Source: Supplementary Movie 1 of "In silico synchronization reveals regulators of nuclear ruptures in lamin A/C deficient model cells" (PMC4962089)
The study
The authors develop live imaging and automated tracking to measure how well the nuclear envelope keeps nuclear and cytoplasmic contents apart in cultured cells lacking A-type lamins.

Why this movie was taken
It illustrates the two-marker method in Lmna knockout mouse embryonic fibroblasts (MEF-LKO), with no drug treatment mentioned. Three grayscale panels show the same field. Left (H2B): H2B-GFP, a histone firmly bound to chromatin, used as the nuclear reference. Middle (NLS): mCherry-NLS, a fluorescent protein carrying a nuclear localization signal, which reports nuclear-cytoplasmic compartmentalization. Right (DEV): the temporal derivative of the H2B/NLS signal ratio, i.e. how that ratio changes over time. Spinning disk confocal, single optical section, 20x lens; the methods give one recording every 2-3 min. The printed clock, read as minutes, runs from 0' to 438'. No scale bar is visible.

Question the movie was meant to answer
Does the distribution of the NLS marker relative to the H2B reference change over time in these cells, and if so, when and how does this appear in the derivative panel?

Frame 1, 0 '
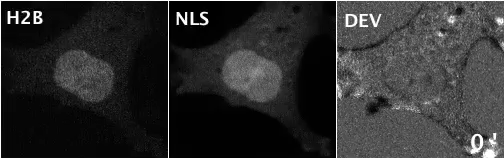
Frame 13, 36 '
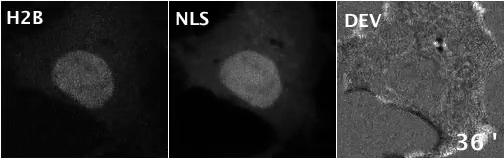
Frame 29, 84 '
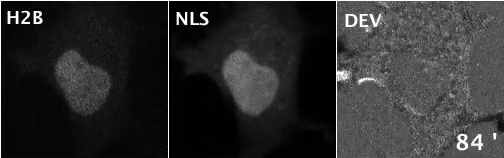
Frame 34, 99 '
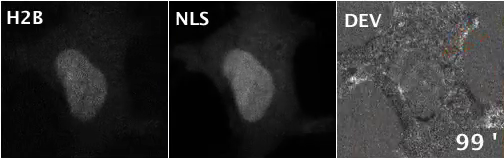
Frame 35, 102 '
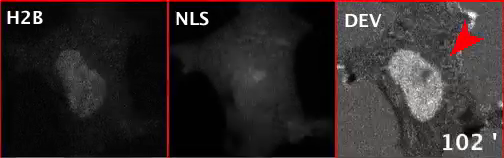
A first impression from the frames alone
A small leak, not marked in the movie, precedes the three full ruptures and reverses within about 12 minutes. Seen: at 39' the derivative turns brighter across the whole nucleus and darker in the cytoplasm, the same sign as at 102', 288' and 369' but much weaker. Nuclear NLS dips and recovers by about 51', and no arrow marks it. The nucleus is a smooth oval at the time. Inference: a tiny or very short-lived breach may have closed before NLS could drain. If so, ruptures come in graded sizes, and detection by threshold would miss the small ones. A focus shift explains opposite changes in the two compartments less well.

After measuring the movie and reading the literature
A small nuclear leak before the big ruptures
In one lamin-deficient cell, about an hour before its first full nuclear rupture, the nucleus once lost about 13% of a nuclear marker and regained it within about 12 minutes; the paper's own Figure 1c plots this peak below its detection threshold without discussing it.

What cannot be tested comes first: with no breach marker, no second inert probe and one frame per 3 min, this movie cannot show that a membrane hole opened. And the event is single: 1 small pulse in 1 cell, without a clear repeat in the 3 other movies.

The pulse itself is real. At 39' nuclear NLS drops 12.9% in one frame and 90% of the loss returns within 12 min. The fall is larger than the accompanying H2B dip predicts (z -8.8; worst of 134 baseline steps -5.3). The cytoplasm gains 1.2 grey levels nearby and 1.4 farther out, with no background change. Taken singly these gains are ordinary: 3 and 1 of 134 baseline steps match them. Taken together none does. In the derivative panel it stands at z 7.2; the three marked ruptures reach 22-26 and nothing else exceeds 3.2.

A focus shift is the main technical rival, since H2B falls 5.7% and the outline shrinks 2%. But H2B falls at the three true ruptures too, in a similar proportion to NLS (0.29 here, 0.29-0.43 there, 0.53 in ordinary fluctuation). A lamp change would have dimmed the cytoplasm. A brief partial barrier failure is the best reading, about 75%; a short lapse in pore transport remains possible. The cause is untested.

That ruptures vary in size is supported within narrow limits. In this cell one small event recovered with a half-time of 6 min and three large ones with 36-78 min. In Movie S2, fixed masks recover drops of 31, 40, 56, 58 and 60% in 4 of 8 nuclei, but only 846 of about 2,400 steps could be tested, and the two weaker candidates are ambiguous. S3 and the tested part of S4 show full ruptures only.

The paper already holds this. Figure 1 is this cell, and its derivative trace shows the peak below the cutoff. The authors count ruptures only above a 20% loss, report that recovery scales with extent, define a fast class and invoke "weak, sub-threshold" ruptures. They do not discuss this peak. Figure 3 and Figure S1 add nothing about it. What is left as new is only naming it and measuring its cytoplasmic gain.

Practical note: the printed clock counts freeze frames, so the ruptures printed at 288' and 369' occur at about 273' and 354'.

Verdict: true observation, plausible but unproven mechanism, already plotted by the source.

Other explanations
1. Focus or z shift (about 10%). For: H2B falls 5.7%, area falls 2%. Against: NLS falls far more than H2B predicts (z -8.8) and the cytoplasm gains. H2B also dips at the 3 true ruptures, so the dip may be crosstalk (inference).

2. Short lapse in pore transport without a hole (about 12%). The small probe can cross pores passively (established knowledge). Against: abrupt loss within one 3-min frame. Not excluded by this movie.

3. Lamp, exposure or display jump (about 2%). Against: cytoplasm rose and background stayed flat.

4. Compression or derivative artefact (about 1%). Against: present in the raw NLS panel and in the authors' trace.

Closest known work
Nearest: PMC4962089 (source, opened). Same cell, same peak plotted, graded severity, fast-recovery class, sub-threshold ruptures proposed. Left as new: only naming this peak and measuring its cytoplasmic gain.

Opened, selected passages only, none found describing a spontaneous small leak: PMC8928808 (transient self-resealing pores in vesicles as an analogy for nuclear rupture), PMC5896979 (automated rupture detection during confined migration), PMC13761373 (repeated bleb ruptures), PMC11445188 (laser-induced rupture).
PMC3342953 and PMC3585029 could not be opened, so they are untested.

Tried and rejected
- Illumination, focus, compression and segmentation: tested with fixed masks, background, H2B residuals and difference maps.
- Focal exit site: not found.
- Crosstalk correction with slope 0.29 makes H2B flat at 39' (33.0 -> 32.9), but that slope comes from a rupture, so it is only a consistency check.
- Second weak leak at about 117-129' during recovery: NLS ratio 1.80 -> 1.56, derivative z about 3, small bump also in Fig. 1c; cytoplasm does not rise, so not claimed.
- Corrected from my first report: the 25% drop in S2 (frame 209) came with a one-frame jump in outline area (1093 -> 2658) and is dropped as a segmentation error. Moving masks also distort the other S2 drop sizes; fixed-mask values are preferred.

